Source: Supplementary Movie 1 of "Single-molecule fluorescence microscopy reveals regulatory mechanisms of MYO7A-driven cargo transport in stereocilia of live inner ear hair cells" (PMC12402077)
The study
The authors develop a light-sheet (diSPIM) method to follow single fluorescently labelled molecules in stereocilia, the F-actin-based protrusions on the apical surface of inner ear hair cells, and use it to study how the motor protein MYO7A behaves there. Tissue is cultured vestibular sensory epithelium (utricle or saccule) from newborn C57BL/6J mice, transfected by gene gun.

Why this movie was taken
It is a control made while setting up the method. A live vestibular hair cell (postnatal day 2) expresses HaloTag alone, not fused to any other protein. HaloTag is sparsely labelled with 0.1 nM JFX554 ligand, so that individual molecules can appear as puncta; signal is dark on a light background. Single panel, one focal plane, 100 ms exposure (561 nm laser, about 0.2 kW/cm2), one frame every 1 s, clock printed from 0 to 179 s, imaged at 37 °C. Scale bar 5 µm. No structures are labelled in the frames.

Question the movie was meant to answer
How do single molecules of HaloTag with no fusion partner appear and behave over time in hair cell stereocilia under these imaging conditions?

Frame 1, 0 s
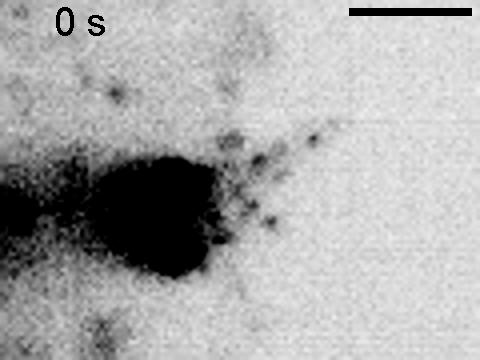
A vestibular hair cell turns bundle deflection into an electrical signal. Stereocilia, membrane-covered rods of tightly cross-linked, parallel F-actin, rise from its apical surface in rows of graded height, and tip links between neighbours pull on transduction channels when the bundle bends. Proteins reach stereocilia tips by diffusion or carried by myosins such as MYO7A, which walk toward the barbed ends of actin at the tips. This cell expresses HaloTag alone, a soluble protein of about 33 kDa with no motor or known actin-binding domain. It therefore tests how an unattached tag behaves: any persistent binding or directed run here would warn against crediting such behaviour to MYO7A.

At the start, the cell body holds so much labelled HaloTag that its signal is saturated, as expected for a cytosolic protein even at sparse labelling. Beyond its apical side, the bundle region carries haze and roughly ten discrete puncta, most within 3 µm of the apical surface and the farthest clear one about 4 µm out, probably along a tall stereocilium. Free HaloTag should blur within 100 ms, so sharp puncta suggest molecules briefly slowed or trapped, though aggregates or vesicles could look similar. A punctum of similar sharpness lies away from this cell, so some signal may be nonspecific dye or autofluorescence. One frame cannot reveal motion.

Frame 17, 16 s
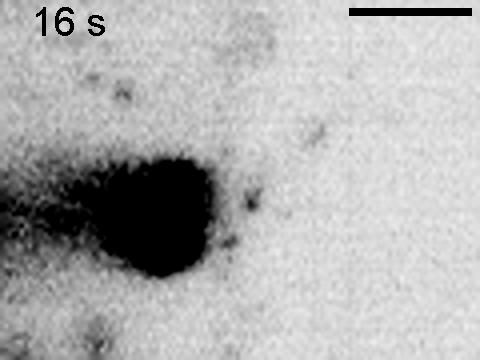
HaloTag molecules exchange quickly between the cell body and most of the bundle, but at two places some label stays put. Over these 16 s most puncta beyond the apical surface change number and position every second, with no steady outward movement, and the haze between them rises and falls. A small soluble protein diffusing at even 1 µm²/s would cover more than a micrometre in one second along a stereocilium, so this turnover fits free molecules.

Two spots break the pattern. One about 4 µm out sits within roughly 0.2 µm of one position in every second from 0 to 13 s, then fades through 16 s. Another, about 1.5 µm from the apical surface, keeps its place through the whole interval. Independent visits by free molecules would hardly refill one point every second, so a trapped molecule, a small aggregate or label stuck to a stereocilium fits better. A neighbouring spot nearly 1 µm from the distal one appears only at 10 and 11 s, as a separate visit would. No punctum makes a sustained run toward the tips.

The puncta away from this cell also stay nearly in place, so they are more likely trapped dye or autofluorescence than free HaloTag.

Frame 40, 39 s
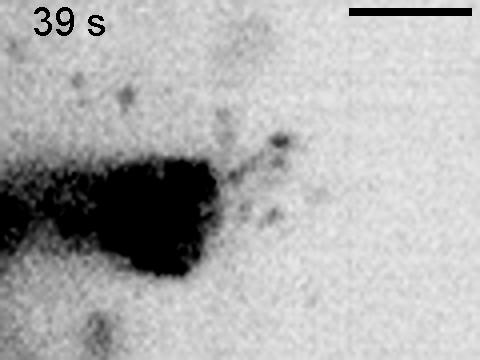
HaloTag keeps entering and leaving individual stereocilia, and its blurred paths now reveal some of them. At 20 s, and most clearly at 39 s, faint linear streaks run from the apical surface into the bundle. The likely cause is one or more unbound molecules moving along a narrow actin-filled shaft during the 100 ms exposure, blurring lengthwise because the membrane confines them sideways. The streaks and clusters appear along different shafts from second to second, and none advances steadily toward the tips, as expected for a tag without a motor.

The distal site about 4 µm out again holds label: a compact spot lies within about 0.2 µm of its earlier position in every second from 18 to 31 s. It is strongest at 20–23 s, then sits at roughly half that contrast from 26 to 31 s, as if one of two labels had left or bleached. It is missing at 32 s, back weakly at 33 s and gone from 34 s. Two holds of about 14 s at one point favour trapping or sticking there over chance visits, so lingering is possible without MYO7A. The basal spot, by contrast, swells into a strong elongated patch at 17–18 s and is gone by 21 s. The spot about 3 µm out at 39 s cannot be linked to the distal site.

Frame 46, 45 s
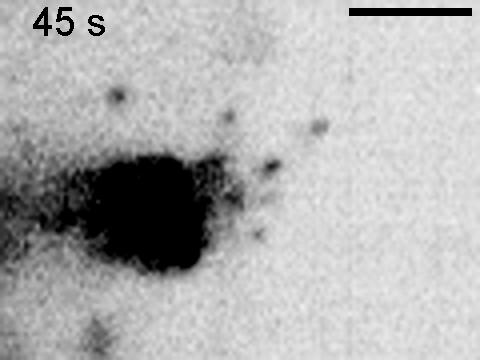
HaloTag is exploring the length of a single tall stereocilium about as fast as a free protein would. Along this shaft the label is two compact spots about 1.3 µm apart at 40 s, an elongated patch at 42 s, a faint streak of nearly 3 µm at 43 s, then a compact distal spot with a trailing streak at 44 s. A single molecule blurring that far in 100 ms would need roughly 15 µm²/s, close to the 12.8 µm²/s measured for GFP in open cytoplasm and only slightly lower in actin stress fibres (PMC11263330); several molecules could also make the streak. Even MYO10, a fast motor, peaks near 1.4 µm/s in filopodia (PMC5077179), too slow to draw it.

Spots from 39 to 42 s could be joined into an outward run of about 1.2 µm at 0.4 µm/s, but it dissolves into the 43 s streak, and independent visits on one shaft would line up like this now and then.

The far spots at 40, 44 and 45 s lie about 0.6–1 µm from the site that held label until 33 s, displaced mostly sideways, so they probably mark a neighbouring stereocilium. No compact spot is there at 41 or 43 s, which favours repeated visits to this place rather than trapping. The main off-cell punctum persists through this interval, so it is probably not freely diffusing HaloTag.

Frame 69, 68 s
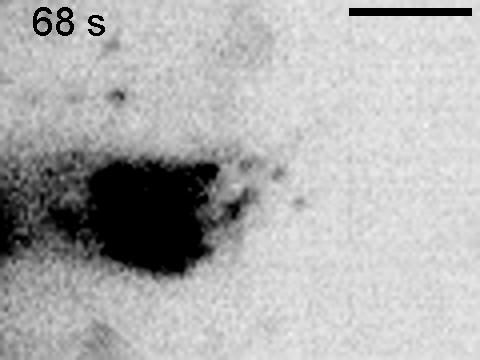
HaloTag is passing along the full length of tall stereocilia, from near the base to the far end. At 46 s a chain of puncta more than 3 µm long fills one shaft, probably several molecules at once, and at 49 s a streak about 4 µm long runs outward from a compact basal spot, ending close to the distal site occupied at 44–45 s. Given these lengths, several molecules on one shaft are likelier than a single one.

That site is then mostly empty, with one compact spot near it at 59 s. Label also reaches farther: a spot about 6 µm from the apical corner appears faintly at 46 and 48 s, clearly at 50–51 s and again at 54 s, with weaker, shifted signal at 52 s and none compact at 53 s. It lies over 1 µm beyond the other site, so it probably marks the tip of a taller stereocilium, and its gaps suggest short visits, though blinking or defocus could also make them. By 68 s the remaining puncta are nearer the base, some possibly on other shafts. HaloTag therefore visits tips without lasting accumulation, as expected without a motor or binding site.

The brief projections at the apical corners probably reflect changing label in stereocilia bases, not cell shape change. The main off-cell punctum fades around 53–58 s and returns, so blinking, defocus or repeated visits by molecules remain possible.

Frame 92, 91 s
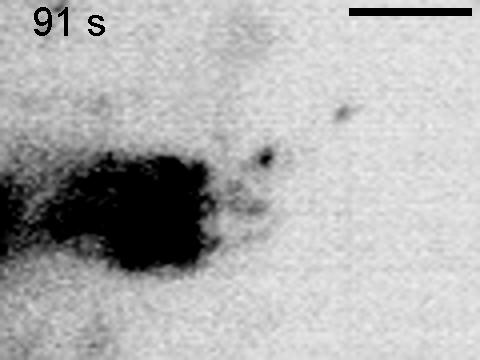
HaloTag reaches the far end of the bundle again without building up there. At 72 s a faint streak of about 2 µm, probably from unbound protein, stops over a micrometre short of the most distal site. Compact label lies near that site at 76, 83 and 91 s, about 6 µm from the nearest apical corner, but not at 80 or 87 s. It matches the far spot of 50–54 s within about half a micrometre, so the same tall stereocilium probably receives separate visits, though blinking or defocus could create the gaps. Just after the 83 s visit, a strong streak of about 3 µm runs along the outer shaft at 84 s and a weaker spot remains there at 85 s. The tip molecule may have diffused back toward the base, or other molecules arrived.

At 91 s a second, stronger punctum lies about 3.6 µm nearer the base, plausibly on the same shaft. It looks slowed or clustered, but one frame cannot establish binding or movement.

The main off-cell punctum is visible through 76 s, weak at 77–80 s, then absent. Bleaching, detachment or another dark period could explain this, so it still cannot be assigned to HaloTag or free dye.

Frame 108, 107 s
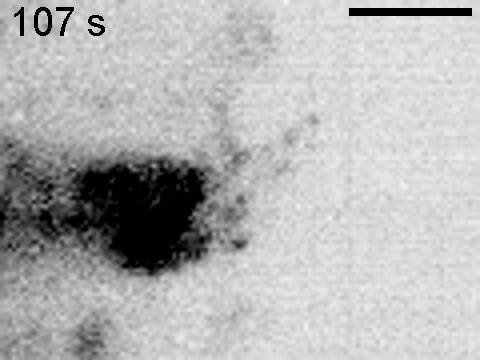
HaloTag is entering several stereocilia at once, as expected for a soluble tag with open access from the cell body. At 102 s two patchy streaks of about 3–4 µm leave opposite sides of the apical surface, so they must mark different shafts. They are probably several unbound molecules blurring within one exposure.

On the far part of the tall shaft, a compact spot at 94 s is followed by fainter signal at 96 s and an elongated patch at 99 s, each farther out. Linked together they would average roughly 0.26 µm/s, a speed that could be mistaken for motor transport. The shaft carries no matching spot at 95, 97 or 98 s, and the label changes shape, so different visits by free HaloTag fit better. Signal at 100, 104 and 107 s lies about 0.5 µm back toward the base, at the same place visited at 40, 44 and 59 s. This place is over 1 µm short of the 91 s spot, so HaloTag repeatedly visits more than one tip, or stops along a shaft.

The saturated cell-body area is smaller at 107 s, but its flicker prevents me from calling this bleaching.

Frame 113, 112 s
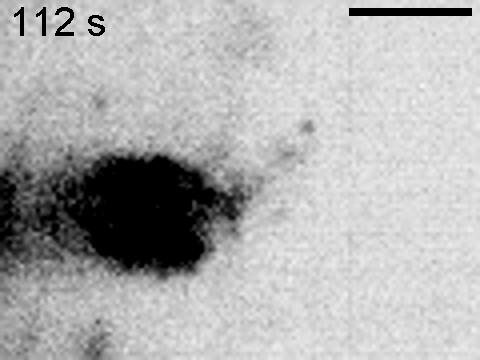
HaloTag label is held at two places, one far out on a tall stereocilium and one near the base, while the rest keeps exchanging. From 108 to 112 s, a compact spot about 4 µm from the apical surface stays within roughly 0.1 µm in five consecutive frames, though it is faint at 109 s. Free protein should leave or smear within one exposure, so a molecule briefly trapped in the crowded actin core or at the membrane, or a small aggregate, fits better than repeated visits. The place differs from the one that held label up to 33 s, so lingering is not confined to one defect, and again it needs no MYO7A; the spot makes no directed run.

Nearer the base, a spot about 1.3 µm from the apical surface also keeps its place through these five seconds, within roughly 0.2 µm. Most other puncta rearrange every second, and by 112 s a broad basal patch and fainter label point toward the far spot, consistent with fresh HaloTag entering by diffusion.

The saturated cell-body area has grown again by 112 s, so the dip at 107 s was mostly fluctuation, but it sits on a slow decline since the start that could be bleaching.

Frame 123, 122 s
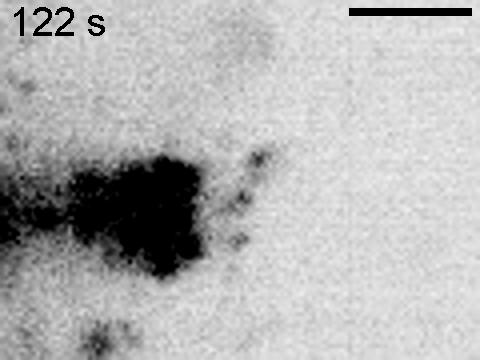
HaloTag's lingering on the tall stereocilium is not lasting, and its exchange with the cell body resumes. The site held for five seconds has no clear compact spot at 114 s, carries a broader, lobed patch at 115 s, and is empty again at 117 s. Signal then appears about 0.4 µm to either side of it at 119 and 120 s, with streaks of roughly 1.5 µm. Blinking or defocus could explain a gap, but the changing shape and position favour release followed by new visits.

Near the base, label stays close to the spot about 1.3 µm from the apical surface in every second through 122 s, though crowding there allows repeated arrivals to look like one held particle. By 122 s the far bundle is clear, and three puncta lie 1.5–2.5 µm from the apical surface, probably on separate shafts. One is this basal site, the outermost was already present at 121 s, and the third is new, so short pauses and fresh entry mix here; no directed run is evident. Away from the cell, a second lower punctum stays nearly in place at 115–119 s, unlike most bundle label; its source remains unknown.

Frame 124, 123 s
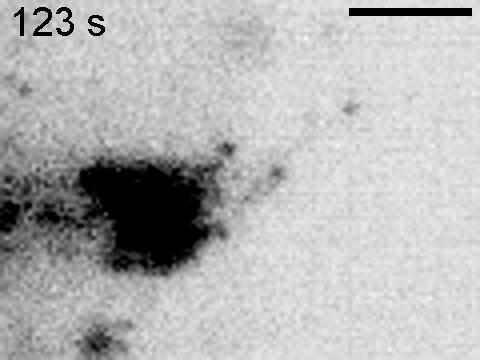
HaloTag has re-entered the far part of the bundle within one second. The three puncta seen at 122 s no longer hold their positions, so the long-occupied basal site has also let go or gone dark. At 123 s, label lies close to two places along the apical edge, at a spot about 3 µm out with a faint streak of nearly 2 µm behind it, and at a compact spot about 6 µm out. The streak points toward the far spot, with only weak signal between, so both probably lie on one tall stereocilium.

If the outermost spot at 122 s had become this far one, it would have covered about 4 µm in a second. That is feasible for free diffusion but too fast for typical myosin transport; an unseen molecule arriving is just as likely. The far spot lies near the most distal site used at 50–54, 83 and 91 s, supporting repeated visits to a tip, though one frame cannot show how long it stays.

The saturated cell-body outline changed again, which I read as label fluctuation.

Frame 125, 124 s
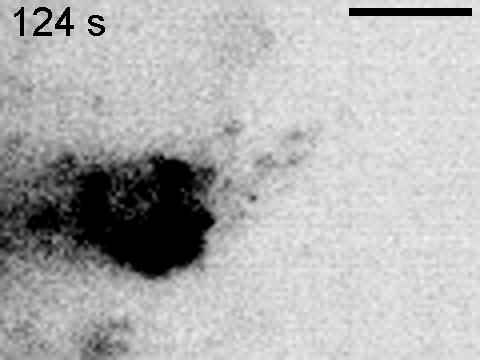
HaloTag has left the far tip within a second and is now spread over the middle of the bundle, so this visit was brief. The compact spot over 6 µm out at 123 s is absent at 124 s, and the spot with its trailing streak is also gone. Small elongated patches now lie about 2.5–4 µm from the apical surface. Two of them sit roughly 0.9 µm apart sideways, so they probably occupy different stereocilia, blurred along the shafts by unbound protein. A returning tip molecule would have moved about 2–3 µm in a second, which free diffusion allows, but fresh arrivals from the base, blinking or bleaching could equally explain the swap.

In the cell body, a paler area opens within label that was saturated at 123 s. An organelle excluding HaloTag is possible, but one second favours fluctuating numbers of labelled molecules near the display limit. The lower off-cell signal has become weaker and more diffuse, so its earlier steadiness is not absolute.

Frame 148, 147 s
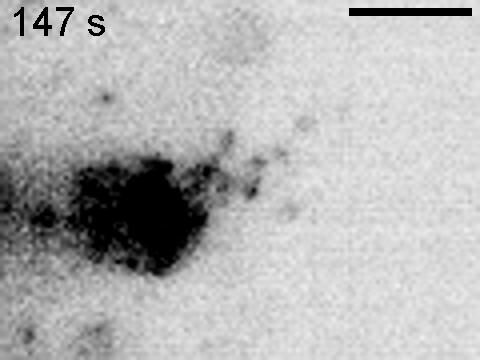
HaloTag keeps sampling many stereocilia independently, with no outward run that I can follow. At 132 s three patches lie side by side across about 2.5 µm, roughly 2.5 µm from the apical surface, so they probably occupy different shafts. By 136 s two strong compact spots replace them. At 139 s those are gone and several streaks of 1–2 µm fan out from the apical edge, as expected if unbound protein is entering the bases of separate stereocilia. A weaker spot about 2 µm from the apical surface keeps its place from 137 to 141 s, another short pause.

Far out, compact label appears at 139 s, about 0.5 µm farther at 141 s, and at that second place again at 143 s, with no compact spot there at 140, 142 or 144 s. By 147 s the outermost faint signal lies about 1 µm nearer the base. This on-and-off pattern fits separate visits, or a blinking particle, and not a steady outward run. The strong spots at 136 s may be briefly slowed molecules or several together.

By 147 s label remains spread from base to far bundle, so bleaching has not exhausted the supply. The saturated cell-body area is smaller; it has recovered from such dips before, but its average has drifted slowly downward.

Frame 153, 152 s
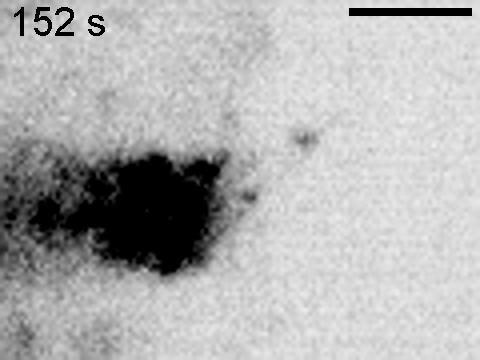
HaloTag fills and leaves the tall part of the bundle within seconds, and its fastest outward steps look like diffusion. At 149 s a streak from near the apical corner ends in a stronger spot. By 150 s a streak of about 2 µm lies farther out along a similar line, ending in a compact spot. If its leading end were the same molecule, it would have advanced nearly 2 µm in a second, faster than typical myosin transport, and it does not continue: signal there is faint at 151 s, and the 152 s spot lies nearer the base or on another shaft. The faint outermost signal at 147 s is gone at 148 s, so that visit was short.

Nearer the base, label recurs within about 0.3 µm of one site at 147, 148, 150 and 152 s, with a shifted spot at 151 s. Repeated entry into one stereocilium or brief hindrance could explain this.

The saturated cell-body area has expanded again, so its second-to-second changes are fluctuation, though it stays below its early size, as slow bleaching would allow.

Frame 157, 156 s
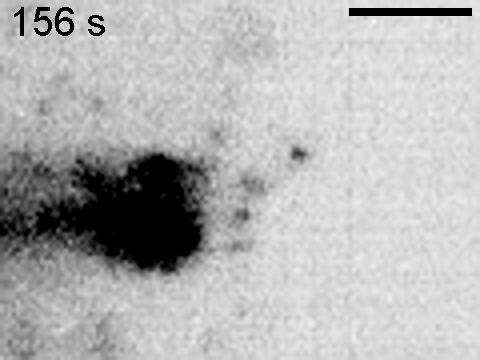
HaloTag sweeps through the tall part of the bundle as a blur, then appears there as a compact spot, still without directed transport. At 153 and 154 s, faint streaks of 2–2.5 µm replace the compact distal spot seen at 152 s and run far out along a similar oblique line, as expected if one or more unbound molecules moved along a narrow shaft during the exposure. By 155 s the distal label is an elongated patch about 1 µm long whose basal end is already compact, and at 156 s a sharp spot stays at that end, about 3.5 µm from the apical surface. A molecule may have slowed there, or another may have arrived.

Nearer the base, two strong spots at 155 s behave differently: one has a weaker counterpart within about 0.2 µm at 156 s, while only diffuse label remains near the other. Brief hindrance and repeat visits both fit. The three patches side by side at 156 s probably occupy separate stereocilia.

The apical corner's loss of saturation at 156 s matches earlier fluctuations.

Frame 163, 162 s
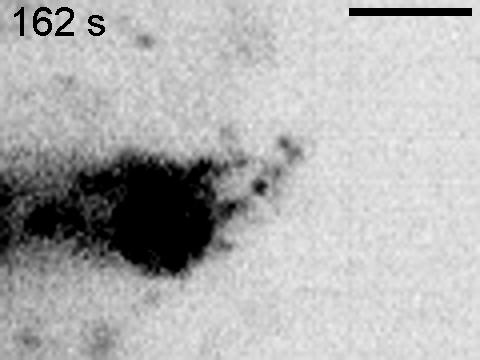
HaloTag is lingering at two places in the bundle while other label continues to exchange along the shafts. The spot about 3.5 µm from the apical surface stays within roughly 0.2 µm of its 156 s position in every second through 162 s, dimming at 157 and 158 s. This favours a hindered molecule, or a small aggregate, over repeat visits, and the pause again needs no MYO7A. Label about 2 µm from the surface also keeps its place each second, with varying strength.

At 160 s the signal at the far site strengthens and is joined by a neighbouring spot; at 161 and 162 s the second spot changes position while the first remains. More HaloTag has probably arrived, on the same shaft or an adjacent one, beside an occupant that did not leave. A streak of about 2 µm at 158 s, then oblique chains of puncta at 159 and 162 s, suggest a diffusive supply from the base, with several molecules in the tall bundle at once. None can be followed on a directed run.

A new off-cell punctum recurs nearly in place from 160 to 162 s, so local persistence is not unique to stereocilia.

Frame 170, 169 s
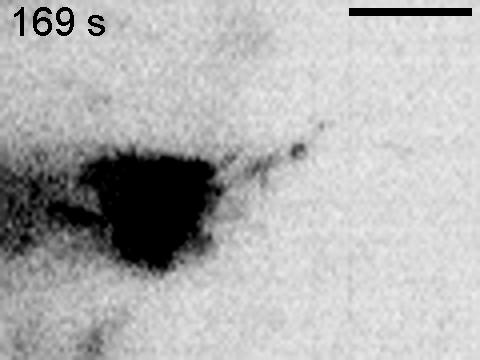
HaloTag is lingering at two places far out in the bundle at once, while much of the label nearer the base turns over every second. The site about 3.5 µm out carries label within roughly 0.2 µm in every second from 163 to 169 s, as an elongated patch at 164 s, faint at 166 s, double at 167 s and compact again at 168 s. It has now been occupied without a missed second since 155 s, with almost no drift, which fits one trapped particle, or label stuck to a stereocilium, with other molecules passing over it. Capture of successive molecules at a shorter neighbour's closed tip or a crowded stretch of shaft remains possible, because the signal varies almost threefold. The spot about 2 µm from the surface holds only until about 163 s before it shifts.

A second far spot, about 5.3 µm from the apical corner, holds within 0.2 µm from 166 to 168 s. At 169 s only a weaker spot remains about 0.6 µm nearer the base, through either backward diffusion or replacement. The oblique row of puncta at 167 s probably marks several molecules on one or adjacent tall shafts. None makes a directed outward run.

The off-cell punctum fades by 166 s.

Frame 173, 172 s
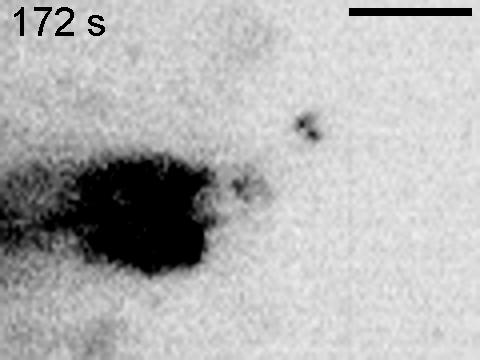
HaloTag label has now gone from both far-bundle sites where it lingered, and new label has reached that region within a second. At the site about 3.5 µm out, a weaker spot remains at 170 s, roughly 0.5 µm from its 169 s position. By 171 s the tall part of the bundle holds no compact spot, while label gathers at the apical corner and in a faint streak just beyond it. After about 15 s in one place, the loss could be release, bleaching or a dark state, and nothing here separates them; the shifted 170 s spot would fit a released molecule or a new visitor.

At 172 s two spots appear about 4 µm from the apical corner, roughly 0.6–0.7 µm apart across the bundle axis, so they probably occupy neighbouring stereocilia. They lie about 1 µm from the old site and follow an empty second, which argues against a slow outward run.

A strong spot near the opposite side of the bundle appears only at 170 s; a sharp image therefore need not mean lasting attachment. The saturated cell-body area shrinks, then recovers, again indicating fluctuation.

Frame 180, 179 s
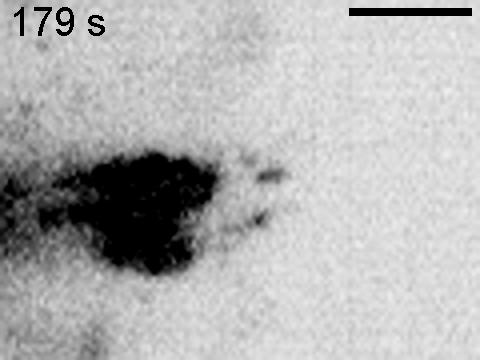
HaloTag ends the recording much as it began, exchanging freely between the cell body and many stereocilia. The two spots seen about 4 µm out at 172 s are gone by 173 s, leaving only a faint streak nearby at 173 and 174 s, so that visit was brief. At 177 s at least five puncta spread across the bundle, probably on several shafts; a second later one double, elongated patch dominates. By 179 s two patches lie about 1.8 µm apart sideways, too far to share a shaft, and one trails a streak of about 2 µm toward the base, consistent with unbound protein blurred lengthwise.

None can be followed outward. Over the whole movie most spots lasted one frame, a few were held for 5 to nearly 20 s without advancing, and apparent runs broke up, so MYO7A movement should be judged by sustained, directed tracks rather than sharp spots or pauses.

The cell body's saturated area shrinks at 173–174 s and recovers by 177 s. Its average has fallen by about a quarter since the start, as slow bleaching would cause, but labelled protein remains available after three minutes.

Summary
Stereocilia stay open to the hair cell's cytoplasm at their bases, so a small soluble protein can diffuse among their cross-linked actin filaments without a motor. HaloTag alone did this throughout the movie. It saturated the cell body and appeared in the bundle as sparse puncta, over nine tenths of which lasted a single frame. Streaks along the shafts, including nearly 3 µm at 43 s and 4 µm at 49 s, probably show unbound molecules blurred during the exposure. Label reached about 6 µm from the apical surface repeatedly (50–54, 83, 91 and 123 s) and was gone within seconds. A small minority stayed put: one site about 4 µm out was occupied from 0 to 13 s and again from 18 to 31 s, another from 108 to 112 s, a third about 3.5 µm out from 155 to 169 s, and a basal spot from 0 to 17 s, each within about 0.2 µm. None advanced. I could follow no sustained run toward the tips. The saturated cell-body area fell by about a quarter over three minutes, probably from bleaching, yet bundle signal was still being replaced at 179 s and tips never filled up.

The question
The movie answers this largely. Unfused HaloTag appears as brief puncta, short patches and shaft-aligned streaks that mostly change within one frame; 43, 49, 122–124 and 153–156 s show this best. Only about 16% of bundle spots had another within 0.2 µm one second later, against roughly 5–8% by coincidence, whereas in the paper's HaloTag-actin movie, a control for stable binding, about 64% did. Because a few spots hold for 5–18 s, a sharp or paused spot alone does not show MYO7A-dependent behaviour. Apparent outward movement (39–42, 94–99, 139–143 s) was not continuous, was no more frequent than chance alignment, and at 0.15–0.4 µm/s was several times faster than a circled run of dimerised MYO7A in a companion movie (roughly 0.02 µm/s). With one frame per second, free molecules cannot be linked between frames, and one cell in one focal plane cannot give a dwell-time distribution, diffusion coefficients or proof that each spot is a single molecule.

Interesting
First, label lingers at particular places on tall stereocilia (0–13, 18–31, 108–112, 155–169 s). Crowded actin, membrane contact, the closed tip of a shorter neighbour, or an aggregate stuck to the bundle could hold it. I am confident of the lingering and unsure of the cause. Because the first site was occupied twice, a local trap is attractive, but a blinking or dimming particle would look the same. Faster imaging with an actin or tip marker, and single-step bleaching to exclude aggregates, would test this.

Second, streaks of 3–4 µm would need roughly 15–30 µm²/s if one molecule made each. GFP in open cytoplasm measured 12.8 µm²/s, and only about 1 µm²/s less in actin stress fibres (PMC11263330), so the shorter streaks suit a single barely hindered molecule and the longest probably contain several. My confidence is low. Millisecond tracking, or photoactivation at the base with tags of different sizes, would measure it.

Third, puncta away from the cell also persist (around 0–76, 115–119 and 160–165 s). Trapped dye, autofluorescence or debris are possible; I am sure only that local persistence is not unique to stereocilia. Untransfected tissue with and without ligand would separate these.

